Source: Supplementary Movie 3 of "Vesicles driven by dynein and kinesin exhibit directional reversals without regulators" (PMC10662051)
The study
The authors attach purified motor proteins to synthetic lipid vesicles and film them on microtubules fixed to glass, with no cells present, to study how vesicles carrying dynein, kinesin-3 (KIF16B) or both behave.

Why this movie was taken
It is a single-motor condition, filmed before the two motors are combined. The vesicles (average diameter about 130 nm) carry only DDB, a complex of human dynein and dynactin with a truncated mouse BICD2 that activates dynein; no KIF16B was added. Vesicles are orange, from a fluorescent lipid; the motors themselves are not labelled. Microtubules, made from pig brain tubulin with rhodamine, are cyan; the brighter stretch marks the minus end, which is on the left, and the dimmer part extends towards the plus end. Single-panel TIRF microscopy. The printed clock runs from 0 to 100 s over 250 frames, so about 0.4 s per frame; playback is 6 times real time. Scale bar 5 µm.

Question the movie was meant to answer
How do vesicles carrying only DDB behave on microtubules: do they move, and if so in which direction, how far and how steadily?

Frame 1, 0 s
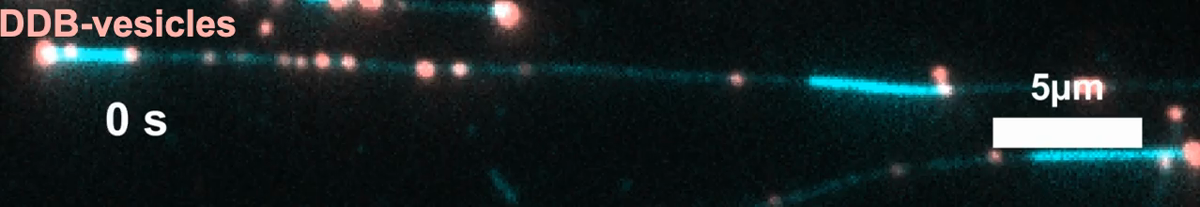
Lipid vesicles here act as minimal cargoes, each carrying dynein-dynactin complexes activated by the BICD2 fragment and no opposing kinesin. Dynein is known to step toward microtubule minus ends using ATP, and dynactin plus an activating adaptor turn it from a weakly processive motor into one that runs for microns. A vesicle can hold several such complexes, so one may stay attached while others let go, and a team may prolong runs. In cells this system carries cargo toward the centrosome. The movie probes whether DDB alone gives directed, sustained transport, as a baseline before KIF16B is added.

At 0 s, vesicles already occupy the main track: several dot its dim shaft, and a bright one sits at the far tip of its minus-end stretch. That is where dynein cargo would collect if it walked there and stayed, but one frame cannot separate arrival from direct binding. The lower-right microtubule appears to run the opposite way, with its bright stretch to the right of its dim shaft, and vesicles sit near that stretch's outer end too. A vesicle lying off any visible track is probably stuck to the glass. Spot brightness may reflect vesicle size or clustering, not motor number, and which vesicles are moving is not yet known.

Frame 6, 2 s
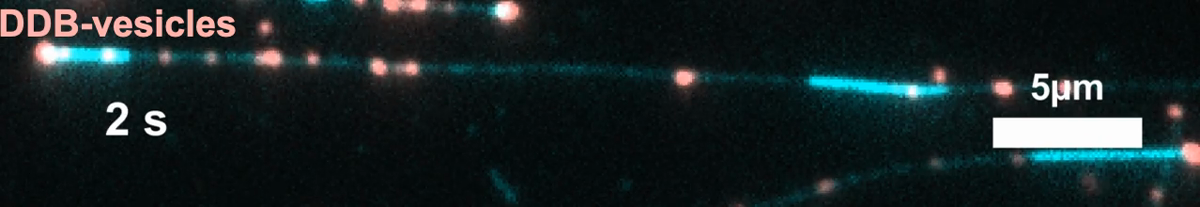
Dynein is hauling vesicles toward minus ends, in steady runs with brief slowdowns and no clear reversals. On the main track's dim shaft a bright pair shifts about 1.5 µm toward the bright stretch in 2 s, or 0.7–0.8 µm/s, within the range reported for activated dynein-dynactin. On the lower microtubule vesicles travel the opposite way, also toward the bright stretch, supporting its reversed polarity: direction follows the track, not flow.

Pace varies. A vesicle entering each left-hand bright stretch slows after about a second, and one midway along the main shaft hesitates before running on, closing on a neighbour. Fewer engaged motors, or obstruction by other vesicles, could explain this; the unlabelled motors leave it open. The vesicle at the main track's minus-end tip stays bound, suggesting dynein can hold on there, though its arrival was not seen. Another beside the middle bright stretch also stays put and is probably stuck to the glass.

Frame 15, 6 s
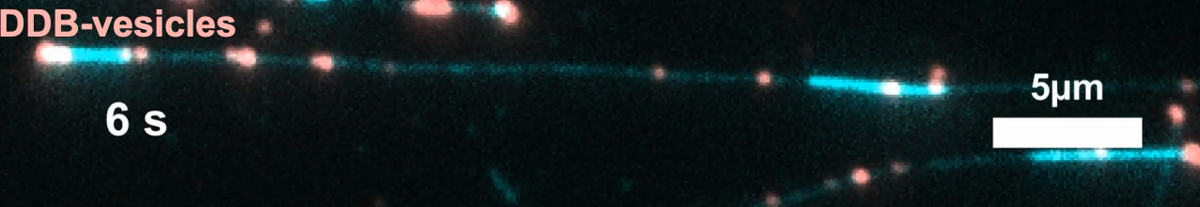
Dynein continues to carry every clearly travelling vesicle toward a minus end, and one now keeps going past the end of a bright stretch. It crosses the middle stretch at roughly 1.3 µm/s, faster than the earlier pair, then continues onto the main track's dim shaft. The two microtubules may overlap there, with several motors letting the vesicle switch tracks, or it may have been on the main shaft all along. Its speed also argues that bright lattice alone does not slow dynein. In the left-hand stretch, a vesicle creeps at about 0.3 µm/s and joins the one at the tip, so arrival by walking is now seen; crowding probably contributes to the slowing.

Runs can also break. A bright vesicle midway along the main shaft vanishes between 3 and 4 s, most likely detaching. On the lower microtubule, one runs quickly, then stalls from about 4 s. Farther left on the main shaft, a faster vesicle catches a paused neighbour and both move on together, without evidence of fusion.

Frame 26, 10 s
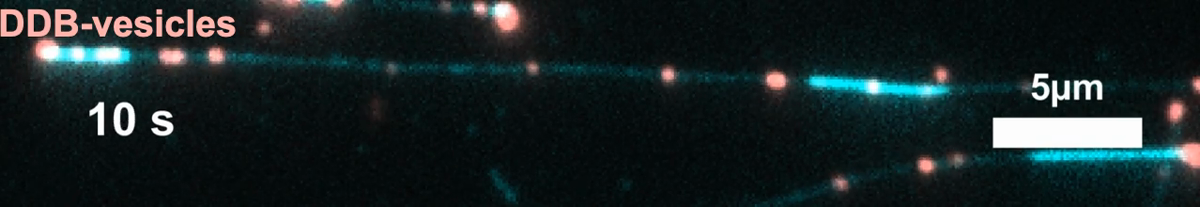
Dynein stalls here are reversible. The bright vesicle held on the lower microtubule restarts at about 7 s in the same minus-end direction, so its motors had paused rather than been permanently trapped. A vesicle waiting where the left-hand bright stretch begins sits for about 2 s, and by 9 s vesicles are inside and nearing the tip. A roadblock clearing, or a change in which motors are engaged, could explain both.

Speeds differ widely on one track. A vesicle arriving from the plus-end side covers nearly 9 µm at roughly 2 µm/s, while another in the middle bright stretch averages 0.5 µm/s and a brighter one crosses it at about 1 µm/s and continues onto the dim shaft. One shaft vesicle slows mid-run from about 1.7 to 0.4 µm/s. Toward the left, a merged cluster separates into distinct vesicles that all keep going, so they were neighbours, not fused. On the lower stretch, another vesicle walks to the tip and apparently joins those there. No clear reversal occurs.

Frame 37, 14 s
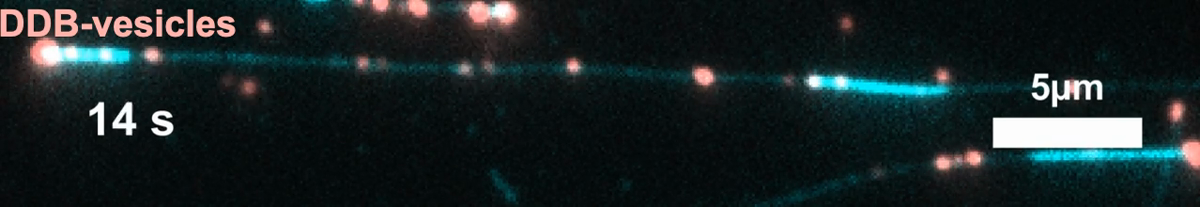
Dynein still drives net transport toward minus ends, but in bursts separated by pauses. The large vesicle on the main shaft runs about 2 µm at roughly 1.2 µm/s, stops near 12 s, and is only just moving again at 14 s. Another, farther left, stops for about 3 s before a vesicle sets off from that spot, again leftward. Both stay bound while paused, consistent with DDB gripping the lattice without stepping, though a local obstacle is possible. A third vesicle slips back by about 0.2 µm before advancing, which is too little to count as a reversal. A fourth slows for about a second on top of a faint vesicle that has not moved since about 4 s, then walks past and leaves it bound there, so even a long-held neighbour can be passed.

On the lower microtubule, a bright vesicle waits about 3 s until a trailing one reaches it, and both then move on. Contact may have helped, but a chance restart fits too. A newcomer runs in behind them at about 2 µm/s. In the middle bright stretch, the leading vesicle nearly halts at its minus-end side, while at the main track's far tip vesicles keep arriving and accumulating.

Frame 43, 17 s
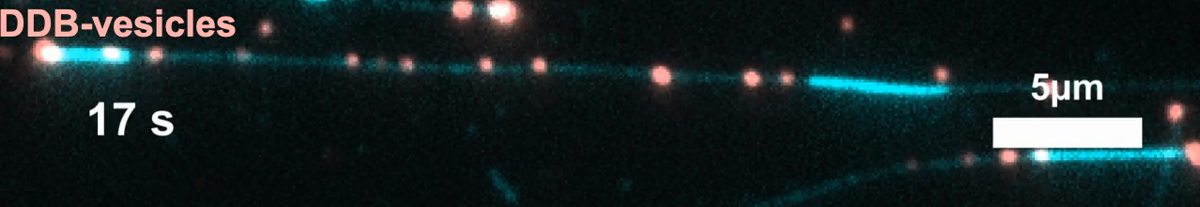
DDB vesicles keep advancing toward minus ends in run-and-pause fashion, and several now stop with open track ahead. The large shaft vesicle speeds up to about 1.3 µm/s, then halts near 16.5 s with no vesicle within about 4 µm in front. Two others, farther toward the minus end, also run and stop without visible contact. Vesicle crowding therefore cannot explain every pause; motors changing state or unseen lattice obstacles probably contribute.

In the middle bright stretch, both vesicles leave for the dim shaft, so the leader's near halt was temporary. On the lower microtubule, the leading vesicle enters the bright stretch at about 1 µm/s with its neighbour behind.

A vesicle appears abruptly on the main shaft near the left bright stretch and immediately runs toward it at about 1.7 µm/s, probably after landing from solution. On a partly visible upper track, vesicles run rightward and gather at one site, as at the other minus ends, but that track's polarity cannot be read confidently.

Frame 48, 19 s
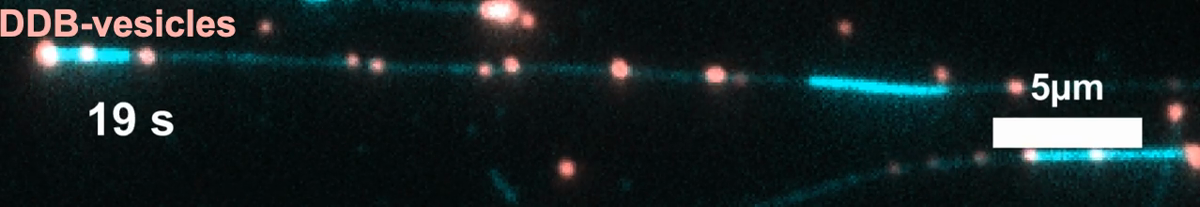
DDB vesicles that had paused with open track ahead are resuming toward minus ends, so those halts were reversible states of the motor team. The large shaft vesicle covers about 1.4 µm, with another brief pause on the way. Behind it, a dimmer vesicle runs at about 1.3 µm/s into a slower leader. The leader then advances while the dim one stays near the meeting point, so contact does not bind vesicles together, and it may have stalled the follower.

Near the left bright stretch, a faint vesicle runs at about 1.7 µm/s until it meets one waiting at the entrance, and stops there, probably obstructed. By contrast, the lower microtubule's leader crosses its bright stretch steadily at about 0.9 µm/s, again arguing against the bright lattice itself slowing dynein.

A vesicle appears abruptly on the lower shaft and immediately runs toward the minus end at about 1.6 µm/s, probably another landing. One appearing off-track stays put, likely stuck to glass.

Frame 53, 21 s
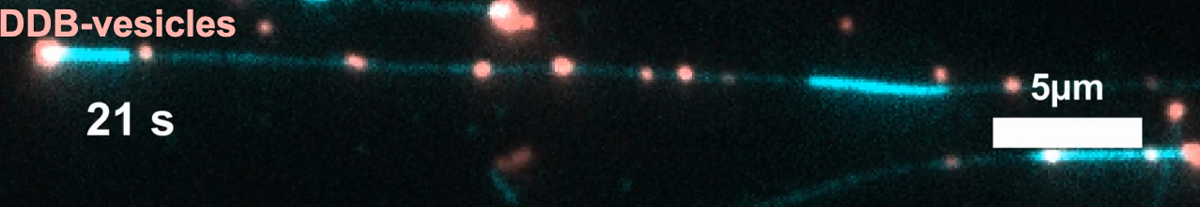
DDB vesicles keep walking toward minus ends, and those meeting on a track can separate again, so contact is not a lasting block. The bright follower on the main shaft was two overlapping vesicles: a dimmer one pulls ahead at about 1.8 µm/s, then nearly stops after 2 µm on open track, while the brighter one continues at about 0.5 µm/s. At the left bright stretch's entrance, a faint vesicle also leaves its waiting neighbour and heads for the tip; it may be the earlier follower, having passed on another protofilament.

Elsewhere, two paused shaft vesicles are caught from behind without yet restarting. On the lower microtubule, a caught vesicle moves off with its follower, so contact has no consistent effect. The large shaft vesicle advances 1.9 µm, unevenly but without a visible reversal.

The off-track vesicle I took as glass-bound has left, so its attachment was at most transient.

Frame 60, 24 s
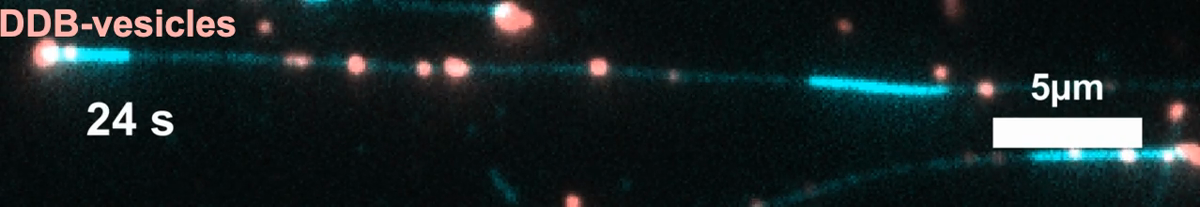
DDB vesicles keep running toward minus ends, and a single spot on the main shaft proves to be at least three vesicles. By about 22 s it splits: a bright one leads at roughly 2 µm/s, a second follows at about 0.7 µm/s, and a third stays put. Motor teams on the same lattice therefore behave differently, probably reflecting how many complexes are engaged and active.

The large shaft vesicle, averaging about 1.3 µm/s, then catches the stalled third one. An elongated signal moves on with nothing left behind, so the stalled vesicle has probably restarted or been towed. Another follower also overtakes a nearly stopped leader and the merged spot advances. Farther left, the halted pair restarts just after 21 s: the brighter member leaves first and covers about 2 µm at 0.8 µm/s, while the fainter lingers about a second before following. Contact alone had not released them at once, so its outcome remains inconsistent.

The vesicle waiting at the left bright stretch crosses it in about a second, then stops just short of the occupied tip, fitting crowding there. On the lower bright stretch a vesicle appears abruptly and runs toward the minus end at about 1 µm/s, likely a landing. No sustained reversal is seen.

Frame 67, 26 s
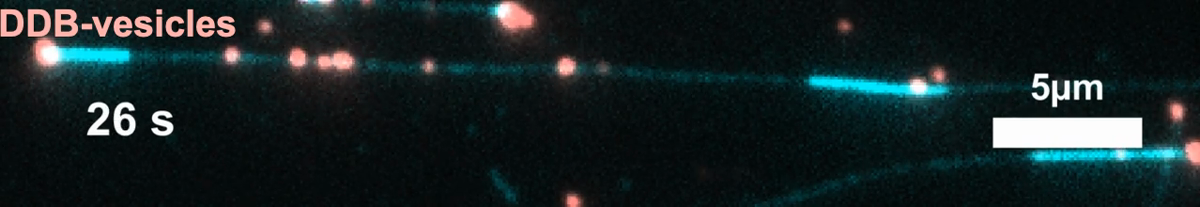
DDB vesicles go on walking toward minus ends, and stalled ones again resume. On the main shaft, the large vesicle and the smaller one ahead cover about 4 µm at 1.3–1.5 µm/s. The halted vesicle in front departs as they approach; it may have restarted before contact. From about 26 s a small vesicle sits behind the large one, probably the stalled one caught earlier, which then travelled along only briefly; a fresh landing is possible. Farther left, the pair that restarted at about 21 s keeps going, merging, separating and closing up again while both advance.

Near the middle bright stretch, a vesicle speeds up from about 0.3 to above 1 µm/s, passes the stationary vesicle and enters. That neighbour is thus no roadblock, supporting attachment to glass beside the track.

Vesicles reach the lower microtubule's tip and join those there, while on its dim shaft a vesicle advances and then vanishes, probably detaching. The vesicle just short of the main tip also disappears as a separate spot, having joined the tip or detached.

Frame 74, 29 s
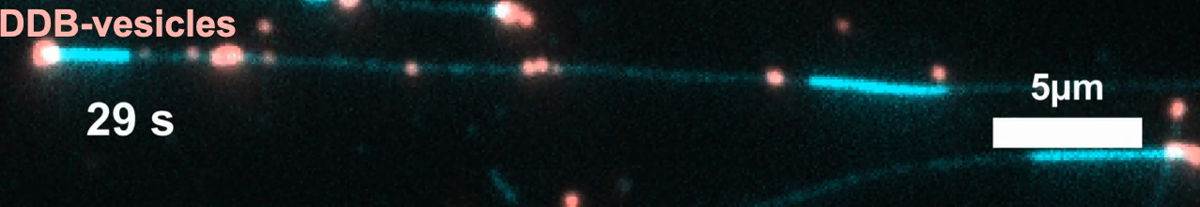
DDB vesicles keep stepping toward minus ends, and the same track carries both the smoothest run so far and several slow ones. The vesicle in the middle bright stretch speeds up, then crosses onto the main shaft at a nearly constant 1.7–1.9 µm/s, so neither the bright lattice nor its end impedes that motor team. The large shaft vesicle, by contrast, nearly pauses on open track, then creeps at about 0.5 µm/s. The small follower closes in and they advance together, so it was walking, not stalled.

Farther left, three vesicles bunch into one spot while still moving at about 1 µm/s. A faint vesicle appears on bare track behind them, probably a landing. The spot ahead separates into two vesicles: a faint one runs on almost to the left bright stretch, while the other stops about 2 µm short of it.

On the upper track, two vesicles run into the accumulation, one at about 2 µm/s. On the lower bright stretch, another slows as it nears the occupied tip, again consistent with crowding there. No sustained reversal appears.

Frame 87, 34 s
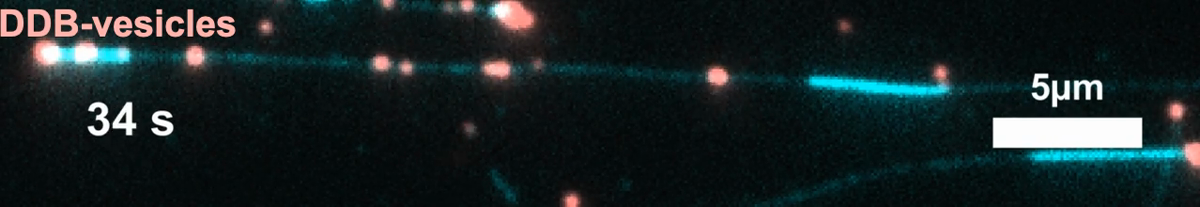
DDB vesicles keep walking toward minus ends, and one motor team sustains a remarkably steady run. The vesicle that left the middle bright stretch covers another 9 µm at 1.6–2 µm/s, passing a faint vesicle creeping near 0.1 µm/s without stopping. Since it sped up near 25 s it has travelled about 16 µm without a pause, at unchanged brightness, so it is probably one vesicle on one unbroken run. The slow one stays behind, so a bound vesicle need not block the lattice; a team probably passes along other protofilaments, and dynein can bypass obstacles in vitro (PMC6783262).

The large shaft vesicle speeds up from 0.6 to about 1.5 µm/s while its small follower halts on open track. It then overtakes a vesicle paused for about 4 s, which shifts only slightly.

The left cluster splits: two vesicles enter the bright stretch, slowing to about 0.5 µm/s, while the third halts 2 µm short and a faint follower stops at it.

A vesicle appears abruptly beyond the middle stretch and immediately runs minus-endward at about 1.4 µm/s, probably a landing. Another touches the lower shaft and soon vanishes, so not every encounter produces a run. No sustained reversal appears.

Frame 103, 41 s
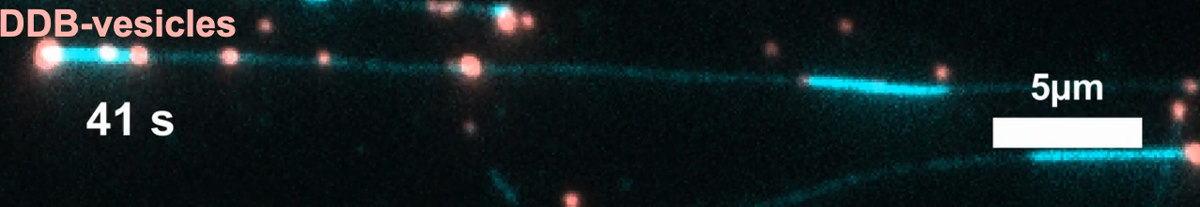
DDB vesicles keep running toward minus ends, each at its own pace. The steady runner from the middle stretch overruns the small halted follower near 35 s: both shift together by about 0.6 µm, then the runner draws ahead at its former speed and leaves the other bound at the new site. A moving team can thus apparently tow a halted one briefly without staying attached to it. The vesicle that probably landed beyond the middle stretch covers about 8 µm without a visible pause, at a nearly constant 1.3 µm/s, and ends on top of that halted vesicle. Before it arrived, the faint creeper sped up from about 0.3 to 0.7 µm/s and passed it, so slow stepping is also reversible and passing does not require a fast motor team.

Farther left, runners at about 1.8 µm/s slow to about 1 µm/s. The vesicle halted before the left bright stretch restarts at about 37 s, with its follower still more than 1 µm behind, so contact did not trigger it. They merge, then one enters the stretch ahead of the other.

The upper-track accumulation shrinks abruptly before 37 s, probably as a bright vesicle detaches, so minus-end retention is not always permanent. No sustained reversal appears.

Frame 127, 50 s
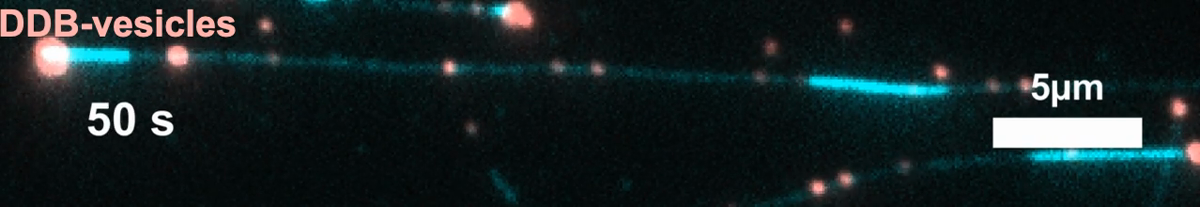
DDB vesicles keep running toward minus ends, and long halts again prove reversible and passable. The bright vesicle that had landed on top of a halted one walks on, leaving it in place, then covers about 10 µm, speeding up from roughly 0.7 to 1.5 µm/s. By 49 s it catches a slower vesicle ahead and the merged spot advances, slowing to below 1 µm/s. The vesicle left behind restarts only at about 49 s, after some 13 s bound at one site. A faint vesicle near it hardly moves for about 3 s, then runs at 1.7–2 µm/s on open track. Probably motors in each team switch between inactive, tethered states and stepping.

Vesicles in the left bright stretch clear into the tip cluster, which enlarges and leaves the stretch empty, supporting walking followed by retention. The upper-track accumulation also regrows.

On the lower microtubule, two vesicles enter, merge and separate while advancing at about 0.8 µm/s; fainter ones appear ahead, probably landings. No sustained reversal is evident.

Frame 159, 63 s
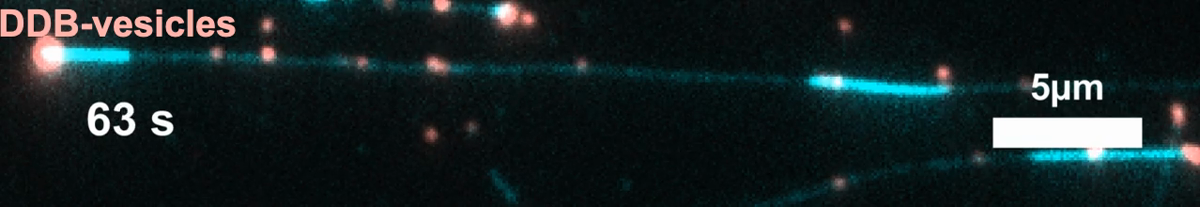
DDB vesicles keep walking toward minus ends, and long halts followed by renewed runs dominate this interval. The bright spot approaching the left bright stretch already creeps at about 0.5 µm/s on the dim shaft, keeps nearly that pace across the stretch, and joins the tip by 59–61 s. The tip cluster is no larger at 63 s despite this arrival, so loss of vesicles or bleaching probably offsets recruitment. A faint follower arrives in fast stretches broken by short pauses, sits for about 3.5 s just inside the stretch, then moves on to the tip. On the main shaft, one bright vesicle halts for over 4 s before leaving at about 0.8 µm/s, and another group held near one site departs at about 2 µm/s, so slow teams can still become fast.

In the middle bright stretch, one vesicle pauses for about 3.5 s while another trails behind; both then advance slowly and close up. On the lower microtubule, a leader nearly stalls inside the bright stretch until a follower arrives, after which a single bright spot moves on. On its dim shaft, a halted vesicle drifts back by up to 0.3 µm over about 2 s before running forward again, too little to count as a reversal. Farther back, a faint vesicle slows to a near halt on open track, again favouring changes in motor state over crowding alone. No sustained reversal is evident.

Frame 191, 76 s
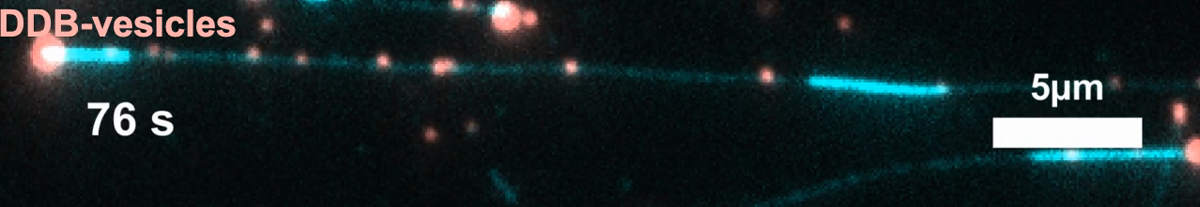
DDB vesicles keep walking toward minus ends, and the main shaft shows how unequal motor speeds make vesicles bunch. A vesicle ahead runs at 0.7–0.9 µm/s, then by 68–70 s slows almost to a halt on open track. Two vesicles from behind, averaging about 1 µm/s, catch it by 76 s. Another, farther left, creeps to a stop by 72 s with nothing close ahead, so motor state again seems the likelier cause.

The pair leaving the middle bright stretch also spreads out, and the follower resolves into a faster faint vesicle and a slower bright one at 0.6 µm/s. Two others then cross that stretch, one at a steady 0.5 µm/s, the other in jumps around a pause of about 2 s, and they close up beyond it. Both start past a faint vesicle that stays bound at the stretch's plus-end edge throughout, probably since about 63 s.

The separate stationary vesicle beside this stretch leaves by 68 s, its last faint signal lying farther off the track, so it was not permanently glass-bound and most likely floated away.

At the main track's minus end, one vesicle crosses at about 1 µm/s and joins the tip. On the lower microtubule, a nearly stalled vesicle restarts by 70 s as others close in. No sustained reversal is evident.

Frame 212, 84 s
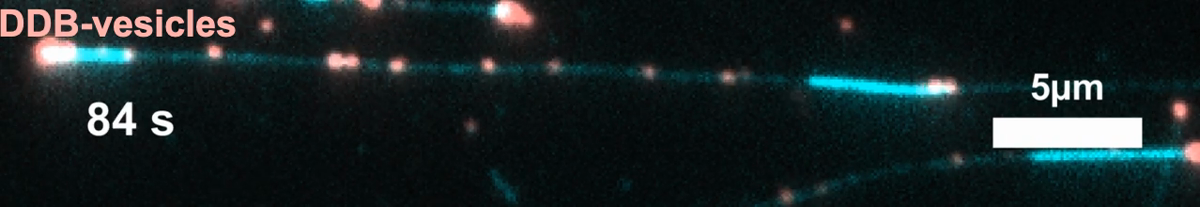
DDB vesicles keep walking toward minus ends, and the bunch on the main shaft comes apart much as it formed, through unequal motor activity. Its brighter members run on at about 1 µm/s, while a faint one stays at the meeting site for about 4 s before creeping forward by 82 s. Contact again left no lasting bond.

Farther left, a vesicle halts for about 3 s with open track ahead, then advances at roughly 0.8 µm/s once another reaches it; contact may have helped, or its motors switched state by chance. Another spot from the middle stretch separates into a vesicle at about 1 µm/s and one slowing to 0.3–0.4.

At that stretch's plus-end edge, the faint vesicle bound there since at least 68 s, and probably 63 s, is still in place when brighter ones reach it near 83 s, and the merged signal then edges inward. A hold of some 15–20 s is the longest seen here; it is far above the mean pause of about 3 s reported for single DDB complexes (PMC9545524), so several gripping motors or contact with the glass may contribute. The main tip signal lengthens along the track, suggesting arrivals queue behind it.

Binding is not permanent: two vesicles on the lower shaft disappear by 80 s, probably detaching, and the upper accumulation shrinks after 82 s. No sustained reversal is evident.

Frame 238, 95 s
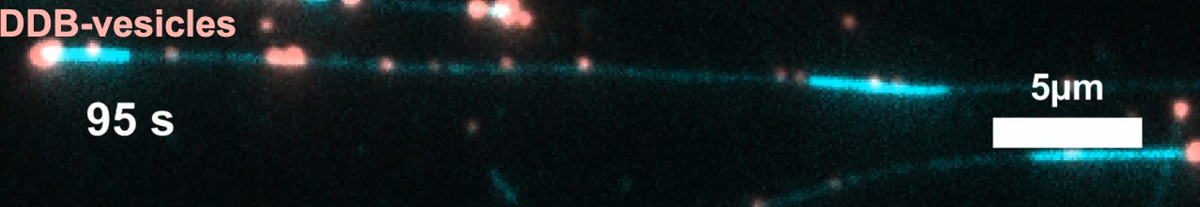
DDB vesicles keep moving toward minus ends, with motor teams held in place while others walk on. On the main shaft a bright vesicle sits at one site from at least 86 to 88 s and is caught from behind. The bunch barely shifts until about 91 s, then covers 1.5–2 µm at 0.8–1 µm/s and slows to roughly 0.3. Whether contact or a change in motor state restarted it is unclear.

Ahead, a slowed vesicle is caught by others by 88 s. The bunch then splits: a bright member enters the left bright stretch at about 0.5 µm/s while a faint one halts behind.

In the middle stretch, bright vesicles creep at about 0.2 µm/s, yet a fainter one draws ahead at 0.8–1.1 µm/s and leaves onto the dim shaft, so the lattice is not what limits them. On the lower shaft, a faint vesicle stays put for over 6 s after its neighbour runs off at 1–1.4 µm/s. The upper accumulation shrinks by 91 s, then regrows as a vesicle arrives. No sustained reversal is evident.

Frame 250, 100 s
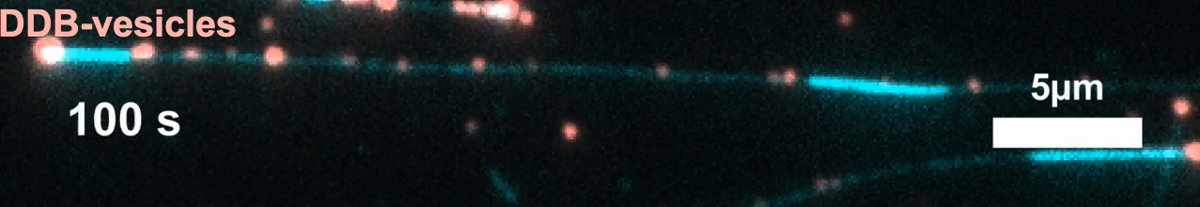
DDB vesicles keep walking only toward minus ends as the movie closes, and stalled teams still switch into fast runs. The bright vesicle creeping through the middle stretch accelerates from about 0.2 to 1.7 µm/s within about 3 s, leaves the stretch, then stops beside a vesicle halted just beyond, probably obstructed.

On the main shaft the slowed bunch breaks up. Its leader runs at about 1 µm/s, catches the faint vesicle halted before the left bright stretch, and reaches the entrance with no spot left at the halt site, so that one probably restarted or was towed. The brightest member stops on open track until a follower merges with it. Another vesicle joins the main tip, while arrivals extend the upper accumulation on its approach side. A vesicle landing off-track stays fixed, probably on glass.

Over 100 s, then, dynein-dynactin teams alone give one-directional but unsteady runs, the longest clear one about 16 µm without a pause, often ending in minus-end retention. Backward slips of a paused vesicle stayed within about 0.3 µm and no sustained reversal was evident, making this a clear baseline for adding KIF16B.

